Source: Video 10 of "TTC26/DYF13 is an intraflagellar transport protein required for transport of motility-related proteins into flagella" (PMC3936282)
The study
The authors examine what TTC26/DYF13 does in cilia and flagella, using cultured mouse cells, zebrafish embryos and the green alga Chlamydomonas reinhardtii. Flagella are built and maintained by intraflagellar transport (IFT), in which multiprotein particles are carried along the flagellum by motor proteins.

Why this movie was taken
To look at IFT in living cells with a defective DYF13 gene (frameshift mutation). The cell is a C. reinhardtii dyf13 mutant that also carries fla3, so it lacks its own KAP, and expresses KAP-GFP instead. KAP is a subunit of the IFT motor kinesin-2; the bright signal reports where KAP-GFP is. Single panel, greyscale, TIRF microscopy, with the labels "dyf13" and "KAP-GFP" in the frame. Images were taken at 20 frames per second for 20 s (400 frames, 0.05 s apart), played at real-time speed. No scale bar or clock is printed, and no label marks the base or tip of a flagellum. Video 9 is the matching fla3 control.

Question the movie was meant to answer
Does KAP-GFP move in the flagella of this mutant, and if so in which direction, how fast and how often?

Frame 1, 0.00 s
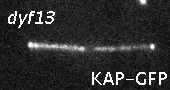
Two flagella of one *Chlamydomonas* cell are probably lying against the glass, pointing in opposite directions: two KAP-GFP-filled segments of similar length lie almost in line, separated by a dim gap where the cell body would sit above the thin TIRF layer. On that reading, the bright outer ends are tips and the inner ends are bases, though nothing marks them and motion must test this.

Each flagellum has a microtubule axoneme inside its membrane. In normal flagella, heterotrimeric kinesin-2 (two motor subunits plus KAP) hauls IFT trains and their cargo to the tip, and dynein-1b returns the trains to the base. In other *Chlamydomonas* work, much of the KAP detaches at the tip and diffuses home. DYF13 belongs to the IFT-B complex, so the question is whether its loss stops the motor, slows it or makes its runs rarer.

Kinesin-2 evidently enters these flagella without normal DYF13, since KAP-GFP extends along both shafts. Its uneven, beaded signal could be trains over a diffusing pool, and the strong outer spots suggest KAP collecting at the tips, perhaps during turnaround. The brighter segment may hold more KAP or simply lie closer to the glass. A single frame cannot show whether any of it is moving.

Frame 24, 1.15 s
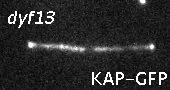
Kinesin-2 is probably already carrying trains outward in both flagella, because KAP-GFP changes place along the shafts within tenths of a second while the tips stay nearly still.

In the brighter flagellum, a faint KAP spot in the inner half moves toward the outer end from about 0.3 s, covering nearly a fifth of the flagellum's length by 1.15 s. Another short outward shift lies closer to the outer end between about 0.3 and 0.8 s. In the dimmer flagellum, a weak spot in the outer half edges outward by less than a tenth of the length. All these shifts go the same way in their own flagellum, which fits motors on an axoneme better than diffusion, although each track is short and crowded by other KAP.

KAP at the inner end of the brighter flagellum hardly moves, so some motor waits or is held there. The outer spots stay bright and in place while the shafts change, which supports KAP being retained or continually replaced there and fits the tip reading without proving it.

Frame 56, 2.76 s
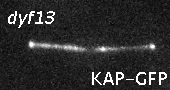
Kinesin-2 probably completes a run in the dimmer flagellum and is well into one in the brighter, so the defective DYF13 gene does not abolish motor-driven movement here. In the dimmer flagellum, the weak outer KAP-GFP spot speeds up after about 1.3 s, lies beside the tip by 1.65 s and joins the tip signal at about 2.0 s, leaving the shaft behind it darker.

In the brighter flagellum, the spot noted earlier keeps a fairly steady course. It moves from just short of mid-shaft at 1.15 s to about two-thirds of the length by 2.21 s, roughly a quarter of the flagellum's length in a second. It can then be followed more faintly to about four-fifths by 2.76 s; arrival is not yet seen.

A large amount of KAP brightens near the dimmer flagellum's presumed base from about 2.3 s and forms a compact spot slightly farther out by 2.76 s. This is probably a train newly loaded with kinesin-2 starting its run.

Sustained outward drift favours motor transport over diffusion and strengthens the tip reading. No clear inward run appears, which would fit KAP returning diffusely, though overlapping signals could hide one.

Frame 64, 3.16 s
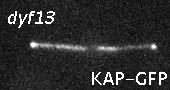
The KAP spot near the base of the dimmer flagellum keeps going outward, which strengthens the reading that kinesin-2 can start a run here despite the defective DYF13 gene. It advances steadily through 2.81 and 2.91 s, then by 2.96 s has become an elongated patch whose outer edge is slightly farther along at 3.16 s, just over a fifth of the length from the base. Some KAP stays at the base behind it, either another train loading or motor left waiting.

Both tip spots also shift slightly in the same direction, about 2 to 3% of a flagellum's length, so the cell itself may be gliding or drifting. The KAP spot outpaces this shift, so some of its movement is along the axoneme.

In the brighter flagellum, the earlier train is faint but probably still moving, from about four-fifths of the length at 2.76 s to a little nearer the tip by 2.96 s. The tip spot then looks stretched inward at 3.16 s, as expected if that train is arriving, although the last step is too weak to be sure. KAP remains concentrated at both tips.

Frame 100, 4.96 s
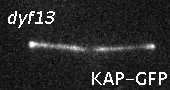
Kinesin-2 probably completes another run in the brighter flagellum. A compact KAP-GFP spot lies just over a quarter of the flagellum's length from the tip at 3.76 s, becomes an elongated patch nearer the tip at 4.06 s, and merges with the tip signal by 4.36 s. KAP stays smeared next to the tip afterwards; that could be motor unloading and diffusing back, or another arrival, because no separate inward track appears. A further train leaves this flagellum's base at about 3.4 s and covers roughly a quarter of its length by 4.5 s.

In the dimmer flagellum, the train at the outer edge of the basal KAP moves from about a fifth of the length to nearly two-fifths by 4.06 s, then almost stops until about 4.7 s. More KAP stays near the base behind it. The train may be paused or still poorly powered; by 4.96 s it has begun to edge outward again. The tip spot stretches inward at 4.96 s, with direction unresolved.

Both tips and the gap between the flagella shift together after 4.66 s, so the cell is moving as a unit. Gliding, which IFT dynein drives in other Chlamydomonas work (PMC3679542), or drift could explain it.

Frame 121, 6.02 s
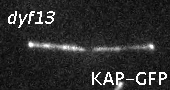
Kinesin-2 restarts the train that had slowed in the dimmer flagellum and starts another outward run in the brighter one. In the dimmer flagellum, a thin KAP-GFP spot leaves the outer edge of the basal KAP, passing from just short of mid-shaft to about three-quarters of the length by 6.02 s, at a pace close to the other runs. A weaker train ahead of it enters the outer third by 5.3 s and reaches the tip signal at about 5.9 s. The basal KAP that still ends near mid-shaft is therefore what stays behind, not the train itself.

In the brighter flagellum, a compact spot forms close to the base by 5.31 s, creeps outward through 5.66 s, broadens at 5.81 s, and by 6.02 s lies about a fifth of the flagellum's length from where it began. The slow start followed by a faster advance might reflect motors engaging fully. More KAP enters at this base by about 5.95 s.

Both flagella again shift slightly together, far less than the KAP spots move. A KAP-rich end of another structure comes into view nearby, probably another cell's flagellum reaching the glass. No inward run is clear.

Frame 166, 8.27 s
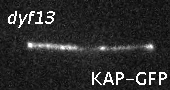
Kinesin-2 probably delivers a train to each tip. In the dimmer flagellum, the train that had paused near mid-shaft continues past 6.42 s and joins the tip at about 6.7 s, when the tip brightens, finishing a run that took just over four seconds. In the brighter flagellum, a KAP-GFP spot outside mid-shaft at 6.77 s is farther out at 7.12 s and again at 7.52 s, covering nearly a quarter of the flagellum's length in about 0.75 s while both tips stay almost still. Extrapolated back, its pace fits the train followed at 6.02 s, although the link is weak at 6.42 s.

A second KAP spot moves out from this flagellum's base to about a fifth of its length by 6.6 s, then stays there until about 7.7 s. It sets off again by 7.92 s and by 8.27 s has split into two spots moving outward, so the pause may have let a train join another or wait for active motors.

In the dimmer flagellum, the basal KAP breaks up as one weak train drifts outward from about 6.9 s. A compact, brighter one leaves the base at about 7.95 s and is creeping outward at 8.27 s. No inward run is resolved. The other KAP-rich structure is gone by 6.42 s.

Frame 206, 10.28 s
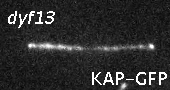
Kinesin-2 carries a KAP-GFP spot through most of the dimmer flagellum, giving the clearest evidence yet of sustained transport in this mutant. The departing train moves outward in every sample, slowly until about 8.9 s and then faster, nearing the tip at 10.28 s. It covers about two-thirds of the flagellum's length in 2 s while the tip barely moves, so neither diffusion nor gliding readily explains it.

KAP gathers at this base again by 9.27 s and by 9.92 s has separated into two trains: a leading one already a quarter of the way out, and a slower one behind. Loading of the motor therefore continues, with departures just over a second apart.

In the brighter flagellum, the two trains released after the long pause both run outward. The leading one goes from two-fifths of the length at 8.27 s to four-fifths at 9.27 s and meets the tip region at about 9.5 s, where KAP smears beside the tip. The other reaches about two-thirds of the length by 9.27 s before blurring. A further train leaves the base at about 8.5 s and nears mid-shaft by 10.28 s. No inward track is resolved, consistent with KAP returning diffusely.

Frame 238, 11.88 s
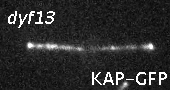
Kinesin-2 keeps delivering trains in both flagella, and the dimmer one now launches them repeatedly. Its earlier KAP-GFP spot moves into the tip signal at about 10.75 s, and the tip brightens, probably completing the run. The leading train behind it keeps going, from about a third of the length at 10.28 s to nine-tenths by 11.88 s, while the slower one follows to about mid-shaft by 11.43 s. A third launch is near the base by 10.95 s and covers about a quarter of the length by 11.88 s. Departures somewhat over a second apart suggest that loading continues without normal DYF13.

In the brighter flagellum, a train leaves the base region by 10.28 s and crosses half the length by 11.88 s, matching the earlier pace. Ahead of it, a KAP patch a little beyond mid-shaft stays in one place throughout, so some motor is held there or the flagellum is best lit or closest to the glass at that point. This flagellum's tip spot grows brighter from 11.08 s, consistent with KAP arriving faster than it leaves. KAP also smears inward from the dimmer flagellum's tip at 11.88 s, as a train closes on it. No inward run is resolved.

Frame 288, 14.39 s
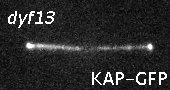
Kinesin-2 drives a train along most of the brighter flagellum. A KAP-GFP spot is just off the base at 11.88 s, moves outward at 12.28 and 12.73 s, and is past mid-shaft by 13.53 s, covering about half the length in 1.65 s with both tips nearly still. It then broadens, and by 14.39 s KAP lies beside the tip and the tip spot is larger and stretched inward, probably as the train arrives, although two patches at 13.98 s weaken that link.

In the dimmer flagellum, one train joins the tip at about 12.0 s and the next, a third of the way out at 11.88 s, passes two-thirds by 12.73 s and joins it at about 13.5 s, giving two successive deliveries. A faint train leaves the base at about 12.1 s and is soon lost. A stronger one appears there at about 12.6 s, advances slowly until 13.13 s, then moves faster, reaching nearly two-thirds of the length by 14.39 s. Departures are thus irregular, half a second to just over a second apart, and the slow start recurs, perhaps as motors engage. Inward KAP runs remain unresolved, so diffusive return is still the simpler reading.

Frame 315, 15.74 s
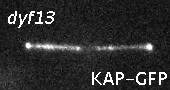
Kinesin-2 delivers the strong train to the dimmer flagellum's tip and starts another after a longer wait. The train passes four-fifths of the length by 15.04 s and joins the tip at about 15.2 s; the tip spot is larger afterwards, as expected if its KAP has been added. The next compact KAP-GFP spot leaves the base at about 14.6 s, two seconds after the last one, and reaches a third of the length by 15.74 s, with fresh KAP at the base behind it. Departures are therefore irregular.

In the brighter flagellum, the tip spot shrinks after 14.64 s, so KAP is probably leaving it after the apparent delivery, without a resolved inward track. A broad KAP patch reappears a little beyond mid-shaft by 15.04 s and stays there. It lies at the same place on the glass as the patch that lingered around 10 to 12 s, although the flagellum has since slid by a few per cent of its length. That points to something fixed to the surface, such as KAP on a train adhering to the glass, or simply closer contact there, rather than a fixed site on the axoneme. KAP gathers again at this base by 15.6 s, perhaps for another departure.

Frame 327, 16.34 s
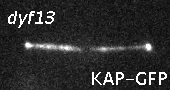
Kinesin-2 launches the train that was gathering at the base of the brighter flagellum, and gives one of the cleaner short tracks so far. The KAP-GFP spot hardly moves until 15.84 s, then advances in each sample, covering about a fifth of the flagellum's length by 16.34 s. Its pace is close to that of earlier runs, and the brief slow start recurs.

The mid-shaft KAP patch ahead of it sharpens and blurs but stays in place. A paused train, KAP held at the surface or closer contact with the glass could explain this; because the train behind keeps moving, transport along this flagellum has not stopped as a whole.

In the dimmer flagellum, the leading train moves outward by nearly a fifth of the length while fading, and reaches mid-shaft. The KAP behind it becomes the stronger spot and edges outward, probably a second train following within about a second. No inward run is resolved.

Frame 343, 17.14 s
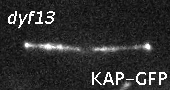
Kinesin-2 carries the newly launched train into the middle of the brighter flagellum. Its KAP-GFP spot moves outward fairly steadily from 16.34 s, covering about a third of the length by 17.14 s, well beyond the roughly 2% shift shared by both tips. Behind it, a second KAP spot separates at 16.49 s and edges outward by about a sixth of the length, probably a following train that moves more slowly.

The leading train reaches the lingering patch by 17.14 s, so the bright spot there may combine both signals. Whether the train passes, stalls or joins the held KAP is not yet clear. The patch does not share the cell's small shift but stays put on the glass.

In the dimmer flagellum, the leading train can be followed while it fades, from mid-shaft at 16.34 s to about four-fifths of the length by 17.14 s, so its run has not ended. The stronger spot behind it moves slowly and weakens after 16.75 s, and KAP fills in at the base by about 17.0 s, consistent with continued loading. No inward run is resolved.

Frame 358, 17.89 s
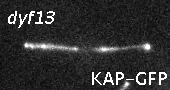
Kinesin-2 keeps both trains moving in the brighter flagellum, so the lingering KAP did not block the track. The leading KAP-GFP spot pauses or blurs around 17.24 s, then moves outward to lie beside the tip by 17.89 s, while the following one passes mid-shaft. Each covers roughly a third of the length in 0.75 s with the tips nearly still, so the second is not persistently slower. The held patch is hidden among these trains. A KAP spot has formed at the base since about 17.1 s and creeps outward by only a few per cent of the length, probably the next train loading or starting slowly.

In the dimmer flagellum, the faint leading train moves the last fifth of the length and joins the tip at about 17.75 s. It has crossed nearly the whole flagellum in about three seconds. The basal KAP sharpens into a strong spot that creeps outward from 17.24 s, by about a seventh of the length, probably a train in the usual slow start. No inward run is resolved, although the crowded shaft could hide one.

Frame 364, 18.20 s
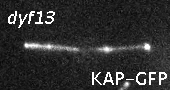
Kinesin-2 probably carries the following train closer to the tip of the brighter flagellum, but a KAP-GFP spot remains behind. The bright patch splits by 18.05 s. Its outer spot keeps moving outward through 18.10 s at about the earlier pace and by 18.20 s blurs into the KAP beside the tip, where the leading train is no longer distinct.

The inner spot, just beyond mid-shaft, barely moves from 18.05 to 18.20 s, so the brightest spot lying farther inward now is not evidence of an inward run. It lies where KAP lingered before the trains passed, so it is probably that held KAP re-emerging, though KAP shed by the train or a stalled train is possible. The basal spot dims but is still creeping outward, by about 2% of the length, so it is probably a departing train in its slowest phase.

In the dimmer flagellum, the leading KAP spot sharpens and advances by roughly 6% of the length in 0.3 s while the tip barely moves, about half the pace of the faster runs. This train is therefore still in its slow early phase.

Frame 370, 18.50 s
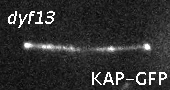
Kinesin-2 probably delivers the following train to the tip of the brighter flagellum. The KAP-GFP beside the tip breaks into patches that draw closer to it and thin by 18.45 s. At 18.50 s the adjoining shaft is dimmer and the tip spot is larger, as expected if that KAP has joined it, although diffusion could also clear the shaft.

The KAP left just beyond mid-shaft stays in place, so it is still not an inward run. Only at 18.50 s does it broaden outward, too late to tell whether it is being picked up again. Near the base, the slowly creeping spot sharpens by 18.30 s and gains about 5% of the length, so the train that had lingered there for over a second is now picking up speed.

In the dimmer flagellum, the leading spot advances steadily by nearly a tenth of the length in 0.3 s while the tip holds still. It is faster than before, close to the pace of the better runs, and it dims as it goes, perhaps as KAP spreads.

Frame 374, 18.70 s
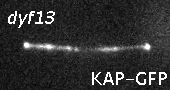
Kinesin-2 appears to be bringing the dimmer flagellum's leading train out of its slow early phase. The KAP-GFP spot moves outward by about 8% of the length in 0.2 s, close to the faster runs, while its tip holds still. It blurs along the way, and KAP now trails behind it, so the exact step is uncertain. The trail could be shed motor or a second train merging from behind.

In the brighter flagellum, the basal train creeps outward by about 5% of the length, and a second small spot is distinct behind it by 18.70 s, probably the next train loading. The KAP beyond mid-shaft spreads outward by 18.60 s, but its brightest part is back near its old place by 18.70 s. Some motor may have left toward the tip, yet most remains held or is being replaced. The tip spot loses its inward stretch, as if KAP beside it had joined it or diffused away. No inward run is resolved.

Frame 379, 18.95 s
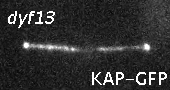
Kinesin-2 moves the next train out from the base of the brighter flagellum, so loading there is still followed by departure. The small KAP-GFP spot newly seen at 18.70 s shifts outward by about 7% of the length, mostly after 18.75 s, and is the most distinct shaft spot by 18.95 s. The train ahead advances by about 5% while fading, so both are still slower than the best runs. Its dimming could reflect KAP spreading or leaving.

The KAP held beyond mid-shaft dims in place. Motor may be dispersing or leaving on passing trains, but no spot clearly departs, and a weaker patch nearer the tip also stays put.

In the dimmer flagellum, the leading train spreads into a patch, but its outer edge moves about 9% of the length in 0.25 s and passes mid-shaft. That pace matches the faster runs, so its acceleration is holding even as it dims. The KAP trailing toward the base is more slowly moving or newly loaded motor. Both tips keep their KAP, and no inward run is resolved.

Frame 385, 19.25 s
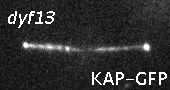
Kinesin-2 brings the newest train in the brighter flagellum out of its slow start, giving a clean short track late in the movie. After blurring at 19.00 s, its KAP-GFP spot moves outward almost continuously. It covers about a tenth of the flagellum's length in 0.3 s, close to the faster runs, while the tips shift by only about 1%. The weaker train ahead advances by a similar amount, so the two keep roughly the same spacing. Fainter KAP appears behind the bright spot by 19.15 s, perhaps more motor entering.

The KAP held just beyond mid-shaft remains in place while the trains approach. That contrast suggests local retention, a stalled train or closer contact with the glass, rather than a general loss of motor activity.

In the dimmer flagellum, the leading train is weaker but still moving at full pace, from just past mid-shaft to nearly two-thirds of the length in 0.3 s. Most of the remaining KAP stays in the basal half and reaches slightly closer to the base, consistent with renewed loading. No inward run is resolved.

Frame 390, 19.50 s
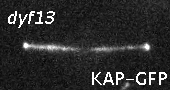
Kinesin-2 keeps trains moving outward in both flagella. In the brighter one, the newest train's KAP-GFP spot breaks up and barely advances until 19.30 s, then moves toward the tip by about 6% of the length by 19.50 s, dimming as it goes. The weaker train ahead shifts by a similar amount and now runs into the edge of the KAP held beyond mid-shaft. Their roughly constant spacing is what two trains on the same axoneme moving at the same pace would give.

The held KAP spreads out without shifting, still consistent with local retention, a stalled train or closer contact with the glass. Its lower contrast at 19.50 s could come from motor dispersing, but one frame cannot show that.

In the dimmer flagellum, the leading train stands out again as a compact spot around 19.35 to 19.50 s, about 70% of the way to the tip, having moved about 7% of the length since 19.25 s. The basal KAP stays put as a diffuse patch. Both tips shift together by about 1%, opposite to the direction of the brighter flagellum's trains, so cell movement does not explain those runs. No inward run is resolved.

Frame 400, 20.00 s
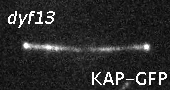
Kinesin-2 is still carrying trains outward as the movie ends. In the brighter flagellum, the trailing KAP-GFP spot advances in nearly every sample, by about 13% of the length in 0.5 s, while both tips barely move. The train ahead has merged with the held KAP beyond mid-shaft. This combined spot sharpens by 19.60 s and creeps outward by only about 5%, so the constant spacing is now lost. The leading train may have slowed there, or its signal may be hidden in the held KAP.

In the dimmer flagellum, the train followed since its start near 17 s moves from about 70% to just over 80% of the length, bringing it close to the tip after a slow start and then a sustained run. The basal patch edges outward.

Overall, kinesin-2 keeps entering and running tipward in both flagella despite defective DYF13, typically covering about a third of the length per second once moving. Resolved departures are irregular, from under one to about four seconds apart. No inward run was resolved, which fits diffusive return. Whether speed or frequency is normal needs a scale and the *fla3* control.

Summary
In *Chlamydomonas* flagella, kinesin-2 hauls IFT trains along the axoneme to the tip. In this dyf13 cell it does so for the full 20 s, in what are probably two flagella of one cell. KAP-GFP spots form near the presumed bases, often creep at first, then travel outward. The best runs are in the dimmer flagellum at 7.95–10.75, 10.9–13.5, 14.6–17.75 and 17.0–20.0 s, and in the brighter one at 11.7–14.3 and 15.6–17.9 s; most cross nearly the whole length. Probable arrivals join the dimmer tip at about 2.0, 5.9, 6.7, 10.75, 12.0, 13.5, 15.2 and 17.75 s, and the brighter tip at about 4.36, 9.5, 14.3, 17.9 and 18.5 s. New trains keep leaving, and several are still moving at 20.00 s. KAP marks both tips throughout, so delivery and loss there are probably roughly balanced. From about 10 s, some KAP lingers a little beyond mid-shaft in the brighter flagellum while other trains pass. Both tips shift together by nearly a tenth of a flagellum's length over the movie, through gliding or drift; the KAP runs are much faster.

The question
Largely answered. KAP-GFP moves in this mutant, and all resolved runs go from the presumed base toward the presumed tip. Once moving, spots cover about a third of a flagellum's length per second. Resolved departures are irregular, from under one to about four seconds apart; about 13 to 18 trains cross a point on each flagellum in 20 s. No inward run rose above noise in either this cell or the fla3 control, which fits other work in which KAP mostly leaves the trains at the tip and diffuses (PMC5662288) and its retrograde traces are faint and infrequent (PMC5451262). The control shows the same tipward-only pattern, with about 18 to 22 trains per flagellum. If both movies share a magnification, which their equal flagellar thickness suggests, this cell's flagella are about half as long and its trains run at roughly 85% of the control pace once clear of the base. Defective DYF13 therefore does not abolish kinesin-2 transport and leaves speed and frequency not far from control. One cell of each kind, without a printed scale, cannot show whether the small differences are real.

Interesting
1. *Slow starts.* Trains near the base are slower than farther out (8.0–8.9, 12.6–13.1, 17.1–18.5 s), at about three-quarters of the outer pace over the first third of the flagellum. In the control, slowing is weaker and confined to the very base of one flagellum. Motors may engage gradually, or trains may still be assembling. Moderately sure of the slow start, unsure that it is a mutant effect. Test: position-dependent speeds in many dyf13 and fla3 cells, imaging KAP together with an IFT-B protein.

2. *Held KAP beyond mid-shaft.* A patch in the brighter flagellum stays at one place on the glass from about 10 s to the end, most clearly at 10.0–12.2, 15.0–16.5 and 18.0–19.3 s, while the flagellum slides past by nearly a tenth of its length. That argues against a fixed site on the axoneme. It could be KAP on a train adhering to the glass, since IFT trains can pause through surface adhesion and power gliding (PMC3679542), or simply a spot of closer contact or stronger illumination. Fairly sure it is fixed to the surface, unsure which. A separate pause, at about a fifth of the length (6.6–7.7 s), ends with two trains setting off, so that one was a real train stop. Test: two-colour imaging with an IFT-B protein and a uniform flagellar marker.

3. *Persistent tip KAP.* The dimmer tip brightens near arrivals at 6.7, 10.75, 12.0 and 15.2 s, and the brighter tip near 14.3 and 18.5 s, fading between 14.6 and 17.6 s, suggesting an exchanging pool. Sure of persistence, moderately sure of exchange. Test: bleach the tip and measure recovery, then bleach the shaft to look for inward diffusion; compare with fla3.

